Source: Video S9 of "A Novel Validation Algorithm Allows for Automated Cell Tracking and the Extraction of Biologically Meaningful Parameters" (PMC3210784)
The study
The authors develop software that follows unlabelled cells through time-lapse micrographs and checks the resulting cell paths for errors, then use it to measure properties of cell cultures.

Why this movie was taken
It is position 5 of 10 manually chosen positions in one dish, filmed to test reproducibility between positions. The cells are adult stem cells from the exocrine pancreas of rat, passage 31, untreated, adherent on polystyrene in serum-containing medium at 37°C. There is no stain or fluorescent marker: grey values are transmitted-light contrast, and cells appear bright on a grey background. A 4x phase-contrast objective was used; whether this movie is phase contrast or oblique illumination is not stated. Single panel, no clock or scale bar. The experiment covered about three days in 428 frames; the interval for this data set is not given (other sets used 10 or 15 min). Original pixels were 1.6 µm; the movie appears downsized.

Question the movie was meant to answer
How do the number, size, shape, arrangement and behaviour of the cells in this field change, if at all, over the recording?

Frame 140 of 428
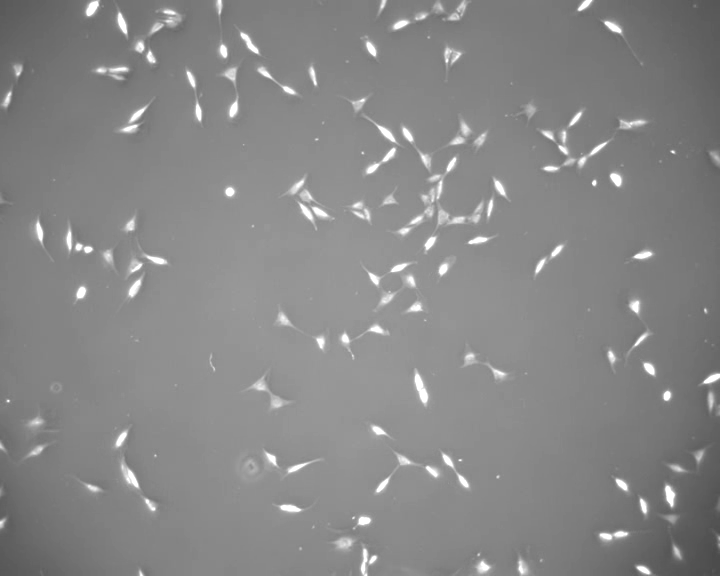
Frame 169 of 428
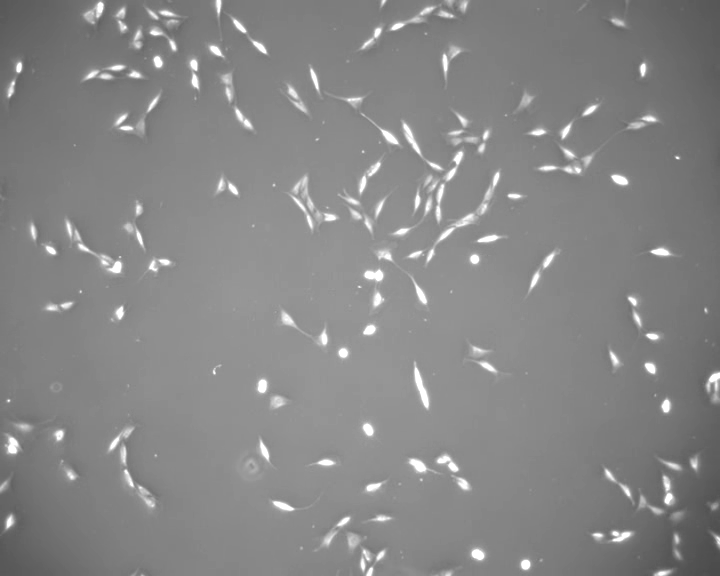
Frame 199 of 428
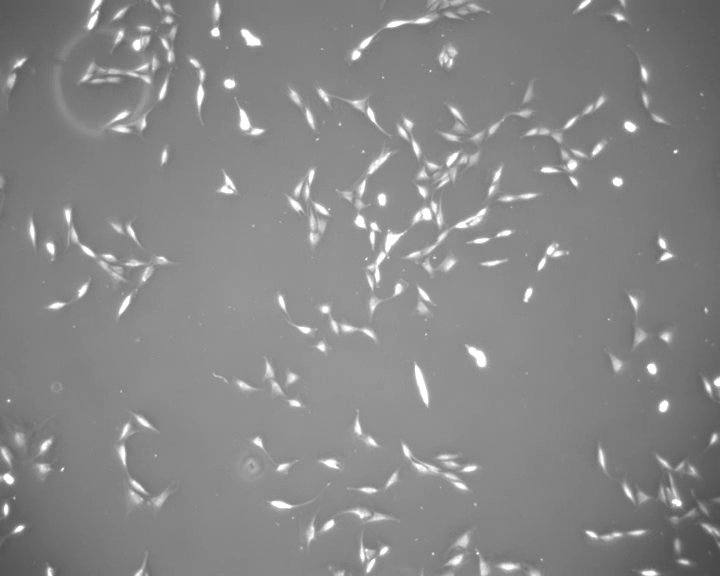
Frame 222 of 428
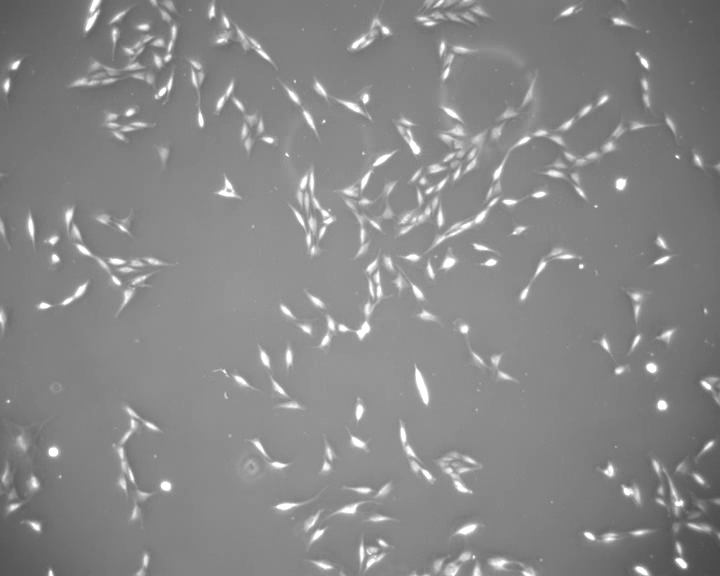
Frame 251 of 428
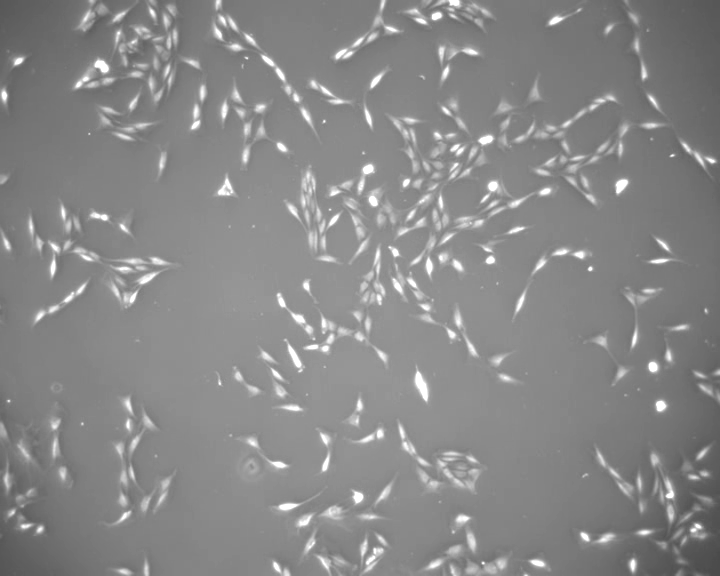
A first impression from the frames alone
A cell pinches into two lobes, recombines, and then stays as one thick, immobile, undivided spindle. Seen: the spindle rounds and pinches around frame 129, its seam fades by about frame 160, and one thick bright body then stays in nearly the same place to the end, shortening while neighbours divide several times. Known: failed cytokinesis can leave a tetraploid, binucleate cell that arrests through p53/p21 in some cell types. Inference: this would be spontaneous cleavage failure with lasting exit from the cycle and loss of motility in untreated passage 31 cells. Two tightly apposed daughters would look alike at this resolution.

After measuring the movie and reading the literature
Divided cell pair stays together, stops dividing
In one movie, one cell rounds up and pinches in two, the halves stay together as one bright spindle, and for about two days this body neither separates nor rounds up again while the cells around it multiply; the movie cannot show whether it is one unsplit cell or two daughters pressed together.

The tests that would decide this finding, counting nuclei and imaging membranes, cannot be run: the movie is unlabelled and the body is clipped at full white. What follows rests on one body in one movie.

The event is real. A nearly stationary spindle retracts between frames 124 and 125, is round at 125-128, pinches into two lobes at 129, and re-spreads as two halves in line with a seam at 140-149 and 154. The seam is then lost in white. The body stays to frame 428, shortening from about 46 to 23 pixels and thickening from 7 to 11, and never rounds again in 291 frames. With about 10 minutes per frame, inferred from Figure 13B, that is about 50 hours, in which an unvalidated blob count of the field doubles about three times. Stage shifts and repeated frames do not explain it.

Recombination is not shown. In Video S5 the waist of a tandem pair almost vanishes near frame 160 and is plain by 171-180, so a lost seam is weak evidence of fusion. The sideways offset of the two ends is 0.33-0.35 at frames 244-376, above all three single-cell controls (0.08-0.15) and the cell's own earlier value (0.07); one known pair gives 0.25. A dimple returns at 370-379. These favour two apposed lobes.

Several measurements go the other way. At 161-243 the offset (0.18) overlaps one single cell, and at 377-428 (0.13) it is in the single-cell range. The waist ratio does not discriminate. The final area is only that of the mother. The S5 pair later forms one rounded body the size of a single mitotic cell. A lobed binucleate cell is thus not excluded.

Loss of motility is weak: the centre moved 13 pixels in 124 frames before, partly by elongation, and 6.5 in 298 after. Arrest through p53/p21 is untested.

The full sequence was found in 0 of 5 other movies; pairs or clumps that stay together after mitosis in 2 of 5, and these later round or open.

The source paper does not mention this cell in what I read, but describes optically merged cells (Figure 4C) and non-dividing fractions, and its lifetime plots leave out cells that never divide. Figure S1 was not available. Lobed bodies with unfinished cytokinesis and non-dividing stromal cells are known. I put an apposed, non-dividing sibling pair at about 58% and cleavage failure at about 28%.

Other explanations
1. Late cleavage failure, one lobed binucleate cell that stops cycling (about 28%). For: one body to the end, no division in about 50 h, single-range outline from 377, final area of one mother cell. Against: two-lobed outline for 244-376 and dimple at 370-379, though a binucleate cell could also be lobed. Literature does not decide: PMC554097 finds drug-treated binucleate cells largely arrested, but attributes this to the treatment and not to failed cytokinesis as such.
2. Two daughters that fuse late, near or after frame 377 (about 9%). For: lobe offset falls to 0.13. Against: fuller overlap would look the same.
3. Dying or poorly attached body (about 5%). For: bright, loses its tails, shrinks. Against: outline changes slowly (overlap 0.74 at 60 frames), no fragmentation.
4. Splice or stage artefact: excluded.
Loss of motility as an effect: not well supported. Net shift does fall (10.8 to 2.2 px per 100 frames), but the cell was already nearly stationary and elongating; stationary cells were not compared as controls.

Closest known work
Nearest: PMC3741384 (opened by keyword): cells in suspension cycle on with uncompleted cytokinesis as two- and multi-lobed bodies; after re-attachment most finish, about 19% become binucleate. Same: lobes stay together after furrowing. Differs: suspension, continued cycling.
PMC6447157 (opened by keyword): in bone marrow stromal colonies on average 16% of cells at day 4 did not divide by day 7. Same: spontaneous non-dividing cells among dividing ones. Differs: no failed cleavage in the passages read.
PMC554097 (opened by keyword): induced cytokinesis failure in human fibroblasts; arrest ascribed to treatment.
Not opened, abstract openings only: PMC4562906 (failed mitosis and oncogene-induced senescence), PMC8703172 (spontaneous quiescence).
Left as new: one untreated, attached pair or lobed body that stays together undivided for about 50 h; a single case, cause unknown.

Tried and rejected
Waist ratio: does not separate before from after. Automated mitosis detection: 34 candidates, many not mitoses, so no rate of failed division is claimed. Persistent round bodies in S11 at (38,463) and (388,549) stay bright through most sampled frames with no mitosis seen, so lasting bright bodies are not special to this cell. A second body in main near (366,664) rounds near 189-195, stays compact (about 85 px) to about 280, then opens with an internal seam that later fades; an analogue only, its first division is not clearly resolved. Hidden second division of the spindle while it shortens at 244-253: no rounding frame by frame. Not run: more single-cell and pair controls for the lobe offset, tracking of every sibling pair, and the remaining five position movies.

